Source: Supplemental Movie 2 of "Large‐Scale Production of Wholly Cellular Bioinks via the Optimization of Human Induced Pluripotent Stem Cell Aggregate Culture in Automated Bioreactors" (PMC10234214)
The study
The authors grow human induced pluripotent stem cells as floating aggregates in stirred bioreactors, pack the aggregates into a printable bioink, and test whether bioreactor-grown aggregates can be directed to different tissue types.

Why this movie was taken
It is part of the tests of mesodermal differentiation. Aggregates of the WTC-11 line were collected from the bioreactor on day 3 or 4, grown in a shaken flask to 250-300 µm diameter, then treated with the Gsk3 inhibitor CHIR99021 for two days and the Wnt inhibitor iWR1 for three days to direct them towards cardiomyocytes. The movie shows them at day 10 of differentiation. It is a single greyscale transmitted-light view with no fluorescent marker described; thick aggregates look dark. There are 22 frames; the frame interval and playback speed are not stated, and no clock is printed. Scale bar 100 µm.

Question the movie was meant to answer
What, if anything, do the aggregates do over the recording, and does it differ between aggregates or between parts of one aggregate?

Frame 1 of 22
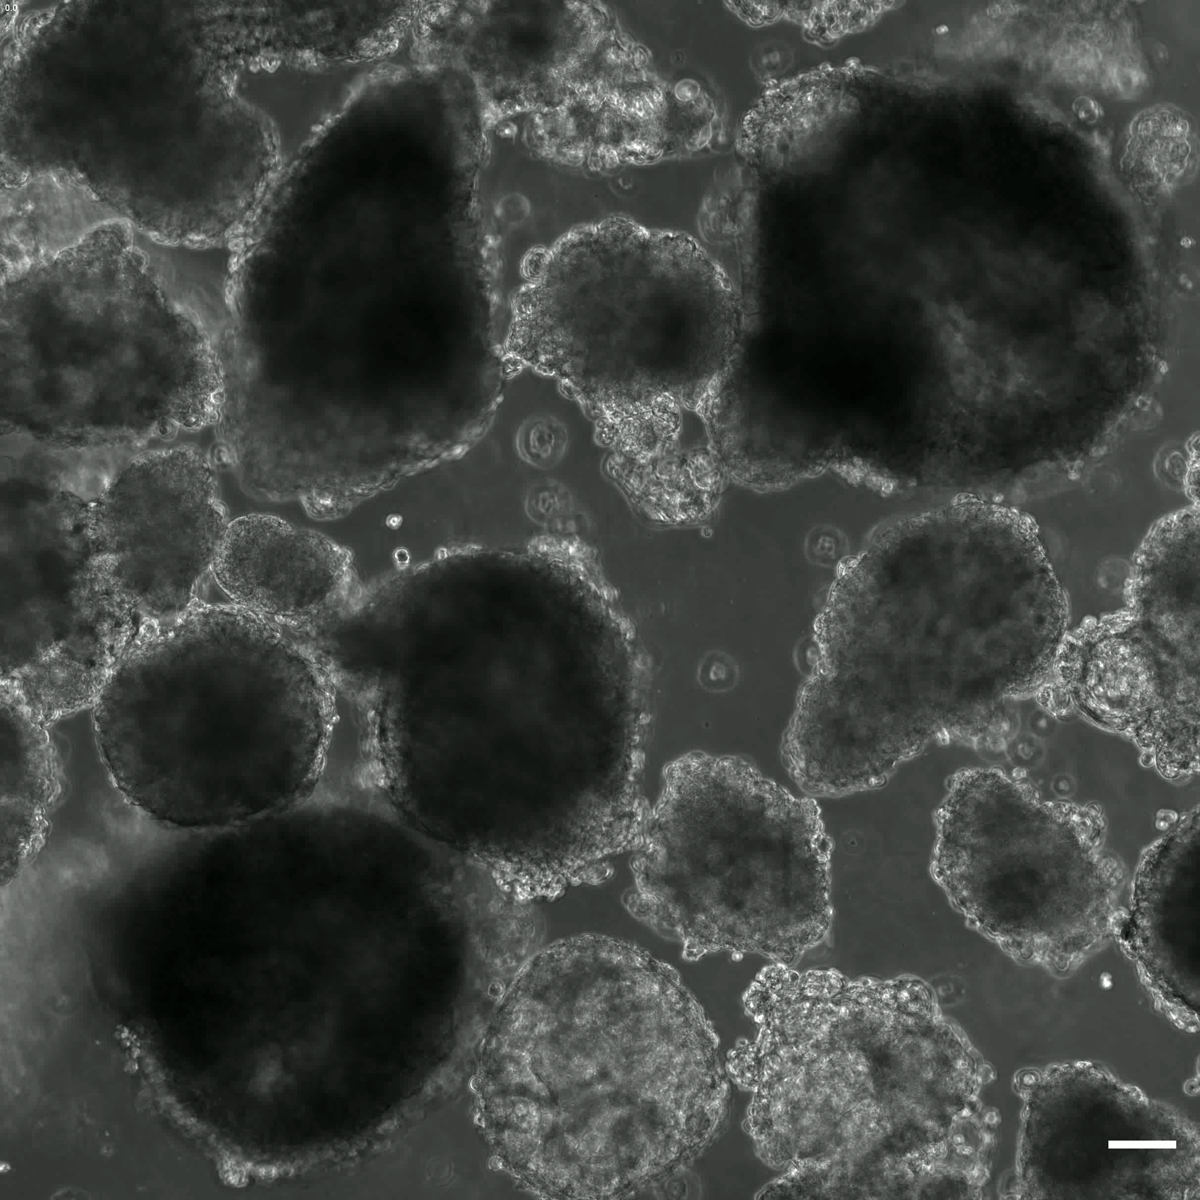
These are clusters of human stem-cell progeny being steered toward heart muscle. Activating Wnt signalling with CHIR99021 pushes pluripotent cells into mesoderm, and blocking it afterwards with iWR1 favours cardiac fate. In comparable suspension cultures given the same two kinds of drug, contraction was first seen at about day 5 to 7 (PMC11251028), so day 10 is late enough to expect beating where conversion worked. In cardiomyocytes, pacemaker-like depolarisation lets calcium in, calcium release from the sarcoplasmic reticulum drives sarcomere shortening, and gap junctions carry the excitation from cell to cell. The movie therefore tests function: cells that are electrically coupled and have working sarcomeres should tug an aggregate rhythmically, while unconverted or non-cardiac regions should stay still or be dragged passively.

At day 10 the population is uneven. Aggregates range from about 200 to nearly 600 µm, so some have outgrown the 250-300 µm starting size, by proliferation, fusion or both. The largest are dense enough to block most light, while others are translucent and loosely cobbled. Several touch, and the central dark aggregate extends a shoulder toward a smaller neighbour, probably through partial fusion, which could couple them mechanically or electrically. Rounded cells at the margins and loose in the medium suggest some shedding or death. One still frame cannot show contraction, and darkness reports thickness and density rather than cardiac identity.

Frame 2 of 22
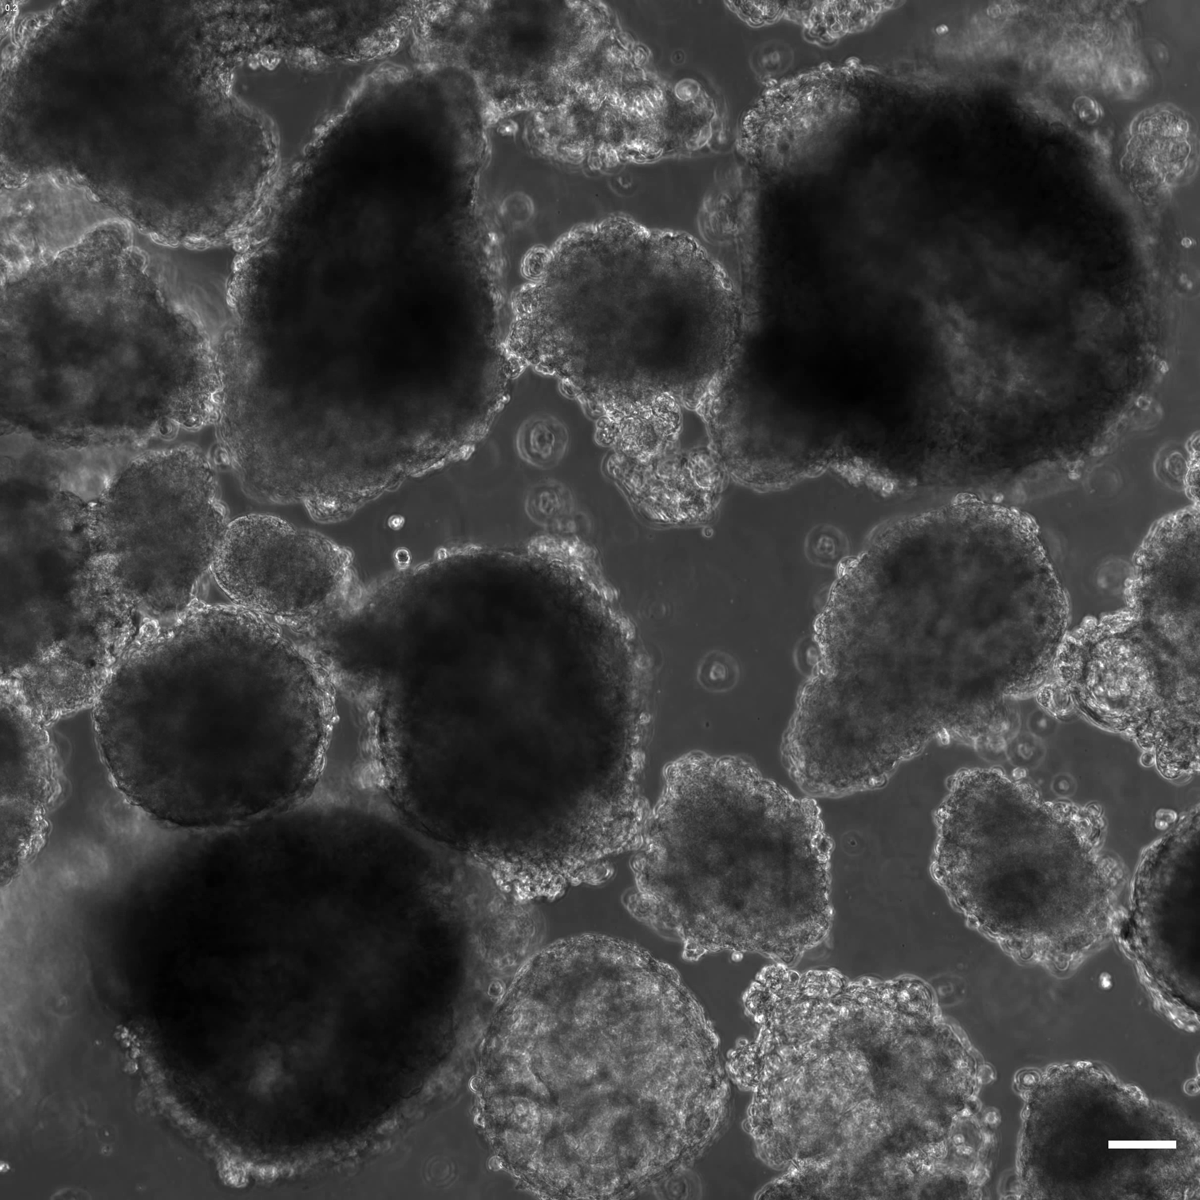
The elongated dark aggregate has moved on its own, the first sign here that tissue may be contracting. Its lower right flank has pushed outward by roughly 10 µm towards the smaller aggregate beside it, its lower edge has shifted slightly, and the shading of its interior has rearranged. The aggregates to its left and below stay in place, so stage drift or bulk flow is unlikely. Two loose cells nearby shift only a little, probably carried by medium the aggregate displaced.

The frame's counter advances from 0.0 to 0.2, probably seconds, which is far too fast for growth, fusion or migration but fits one phase of a heartbeat-like cycle. The outward bulge could be relaxation, as calcium is pumped back into the sarcoplasmic reticulum, or one region being pushed as another shortens. Two frames cannot separate these, and a beat requires the flank to return and the motion to repeat. The other aggregates show no clear movement yet, though they could be between beats.

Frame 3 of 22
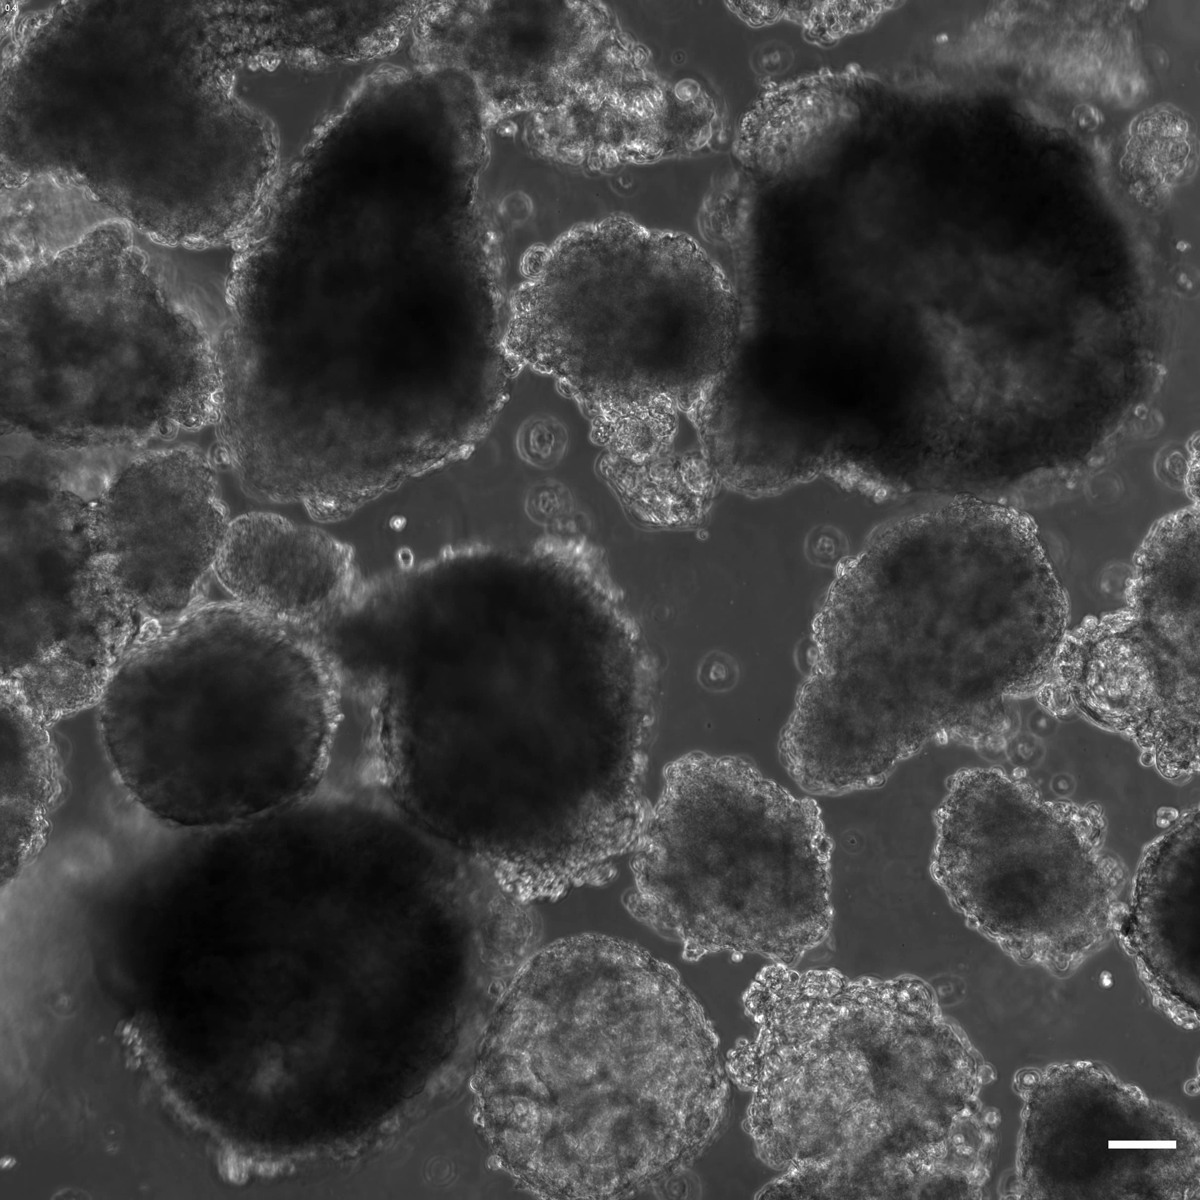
Movement has now spread to two separate groups, which makes active contraction more convincing. The largest aggregate, at upper right, shifts by about 10 µm as a body, and its left flank by about 15 µm toward its neighbour. The pale clump hanging between them swings the same way by roughly 11 µm, probably pushed or pulled passively through its attachment.

In the left-hand cluster, the round dark aggregate and the central one each shift by about 5 µm, and the lower-left dark aggregate's bottom edge draws up by a similar amount. Their margins and those of the small neighbouring aggregate smear, as they would if tissue moved during the exposure. Touching aggregates could be electrically coupled, or one could be tugging the rest.

Two smaller movements are easily missed. The bean-shaped aggregate's tapered lobe shifts by about 3 µm, and the dark aggregate cut off by the far edge of the view slides about 5 µm past its small pale neighbour. The cobbled and small pale aggregates stay within about 1 µm, arguing against stage movement. The elongated aggregate is still displaced, so no full beat is established. With the counter now at 0.4, fast shortening of coupled cardiomyocytes remains the likeliest cause.

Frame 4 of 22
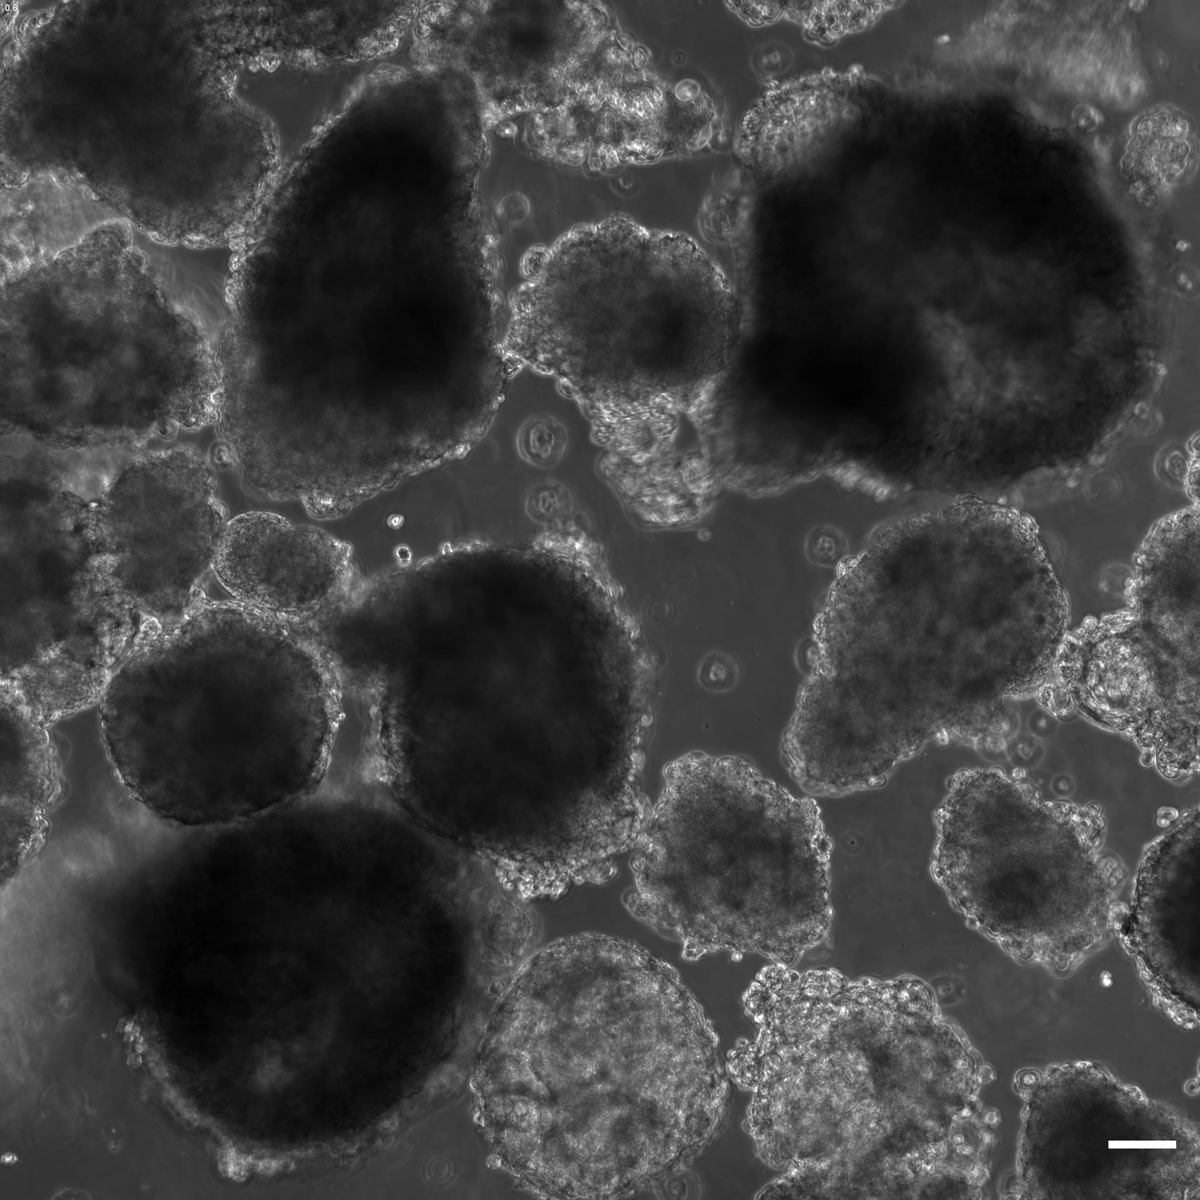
The elongated aggregate completes the first out-and-back movement in the movie. Its lower edge and flank, pushed out in frame 2 and held out in frame 3, are back within about 1 µm of where they began. A displacement that lasts about two frames and then reverses suits a twitch, with calcium clearance and elastic recoil restoring shape, better than drift or rearrangement. The bean-shaped aggregate's lobe has also returned.

The left-hand cluster is still moving, but more slowly. Margins smeared in frame 3 are crisp again, yet the lower-left aggregate's bottom edge draws up by another 5 µm to about 11 µm in all, the round aggregate's edge goes from about 4 to 7 µm inward, and the central aggregate's upper border is lifted by about 7 µm. The two loose cells above it rise a few micrometres, probably carried by medium. This is probably the peak of sarcomere shortening.

The upper-right group is on a different schedule: the largest aggregate stays displaced, with its flank and the pale clump smeared, so both are still moving. Separate timing suggests separate pacing, as expected without a gap-junction connection. The cobbled and small pale aggregates remain still.

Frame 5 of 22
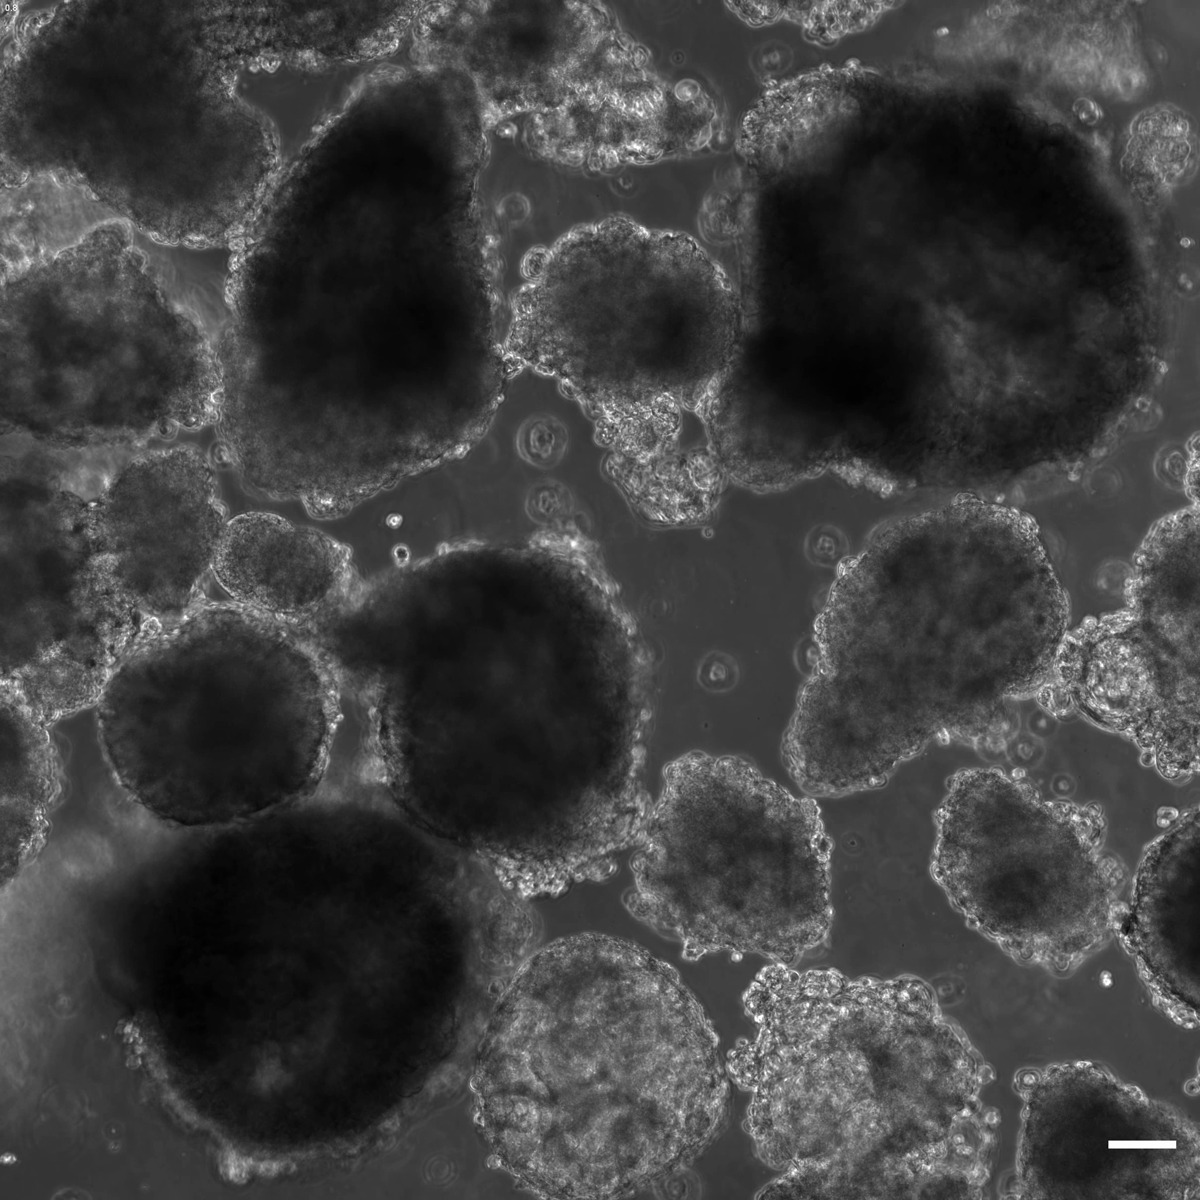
The largest aggregate snaps back, completing its first beat. Its left flank recoils by about 13 µm, and the pale clump, displaced in frames 3 and 4, is sharp again and lies roughly 9 µm closer to its starting place. Tissue that holds a new position for two frames and then returns fully within one suits cardiomyocytes shortening and then relaxing, as calcium is pumped back into the sarcoplasmic reticulum. The displaced position is probably the contracted one, but whether the flank itself shortens or is shoved by tissue contracting elsewhere is unclear. The pale clump is probably cargo, since it follows its attachment.

The left-hand cluster is only part-way back. The lower-left aggregate's bottom edge drops from about 11 to 7 µm above its starting place and the round aggregate slips outward by a few micrometres, while the central aggregate's right margin is still being carried upward by about 5 µm. The two groups therefore remain out of step. The elongated aggregate stays at rest, and most paler aggregates stay still. One cycle in each of two aggregates is not yet a rhythm, so the movement still has to repeat.

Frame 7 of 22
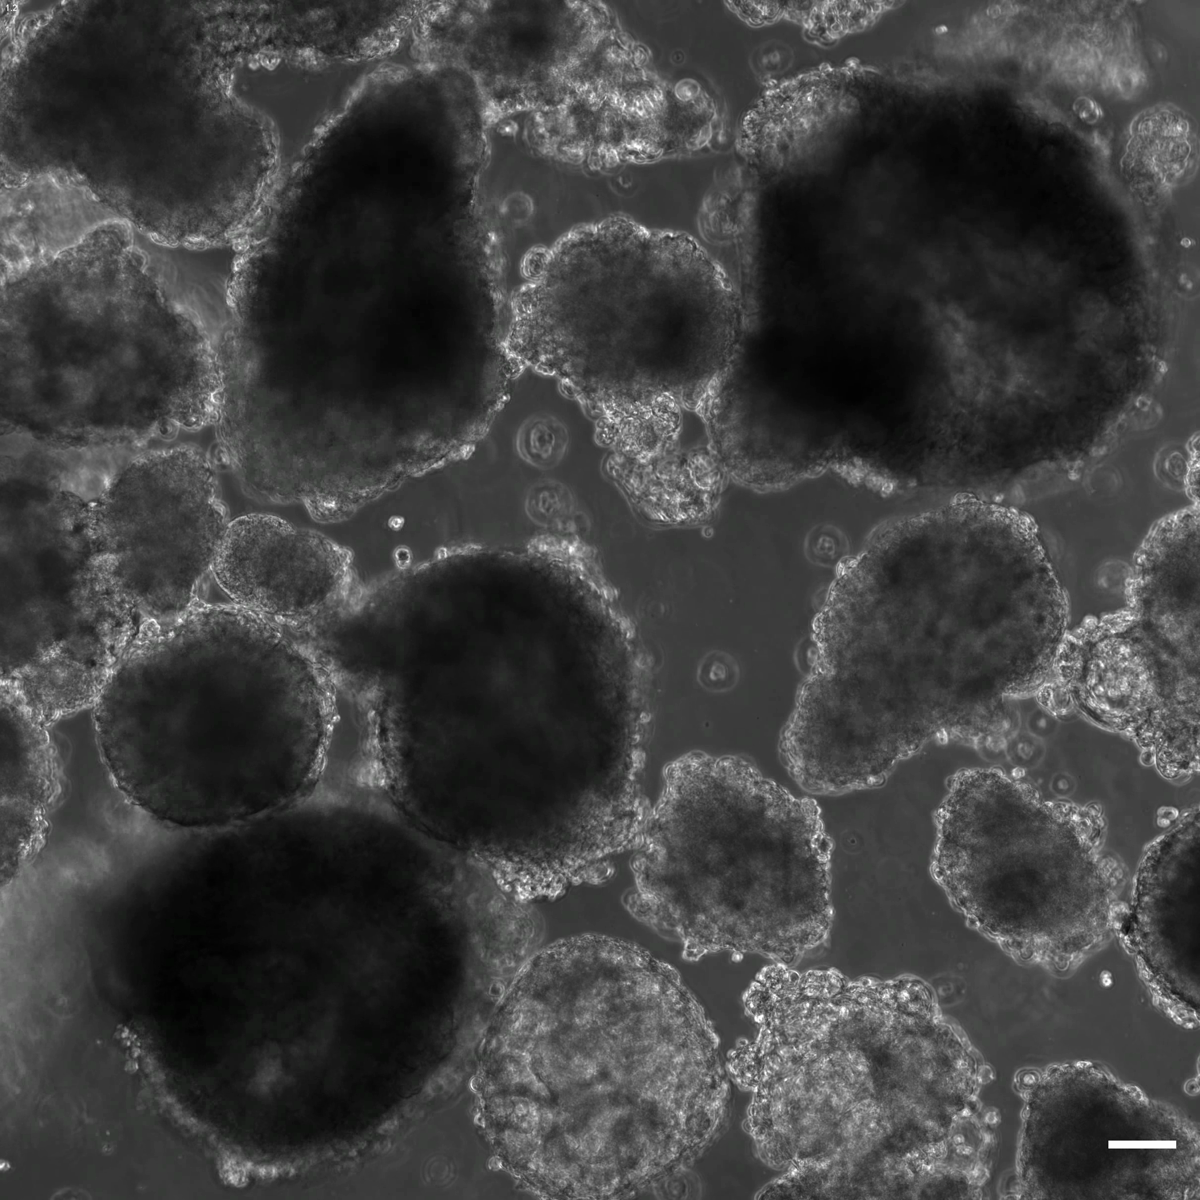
The left-hand cluster finishes relaxing. By frame 6 the round aggregate's outer edge has slid out by about 4 µm, the lower-left aggregate's bottom edge has dropped by about 6 µm, and the central aggregate's upper border and the loose cells above it have sunk back; little changes in frame 7. The cluster took about two frames to reach full displacement and two to return, so at this sampling the stroke and the recovery look similar in length. Calcium clearance and elastic recoil probably drive the return. The shared return supports mechanical linkage, though not necessarily electrical coupling.

The elongated aggregate is displaced again in frame 7, its lower edge by about 6 µm, matching frame 2 and giving the first repetition in the movie. At the same moment the bean-shaped aggregate's tapered lobe shifts by about 3 µm, as it did in frame 3, while its broad end moves only about 1 µm. That small repeated shear suggests a contractile patch in the lobe, recurring after four frames rather than the elongated aggregate's five. The upper-right group is quiet, so the groups remain out of step.

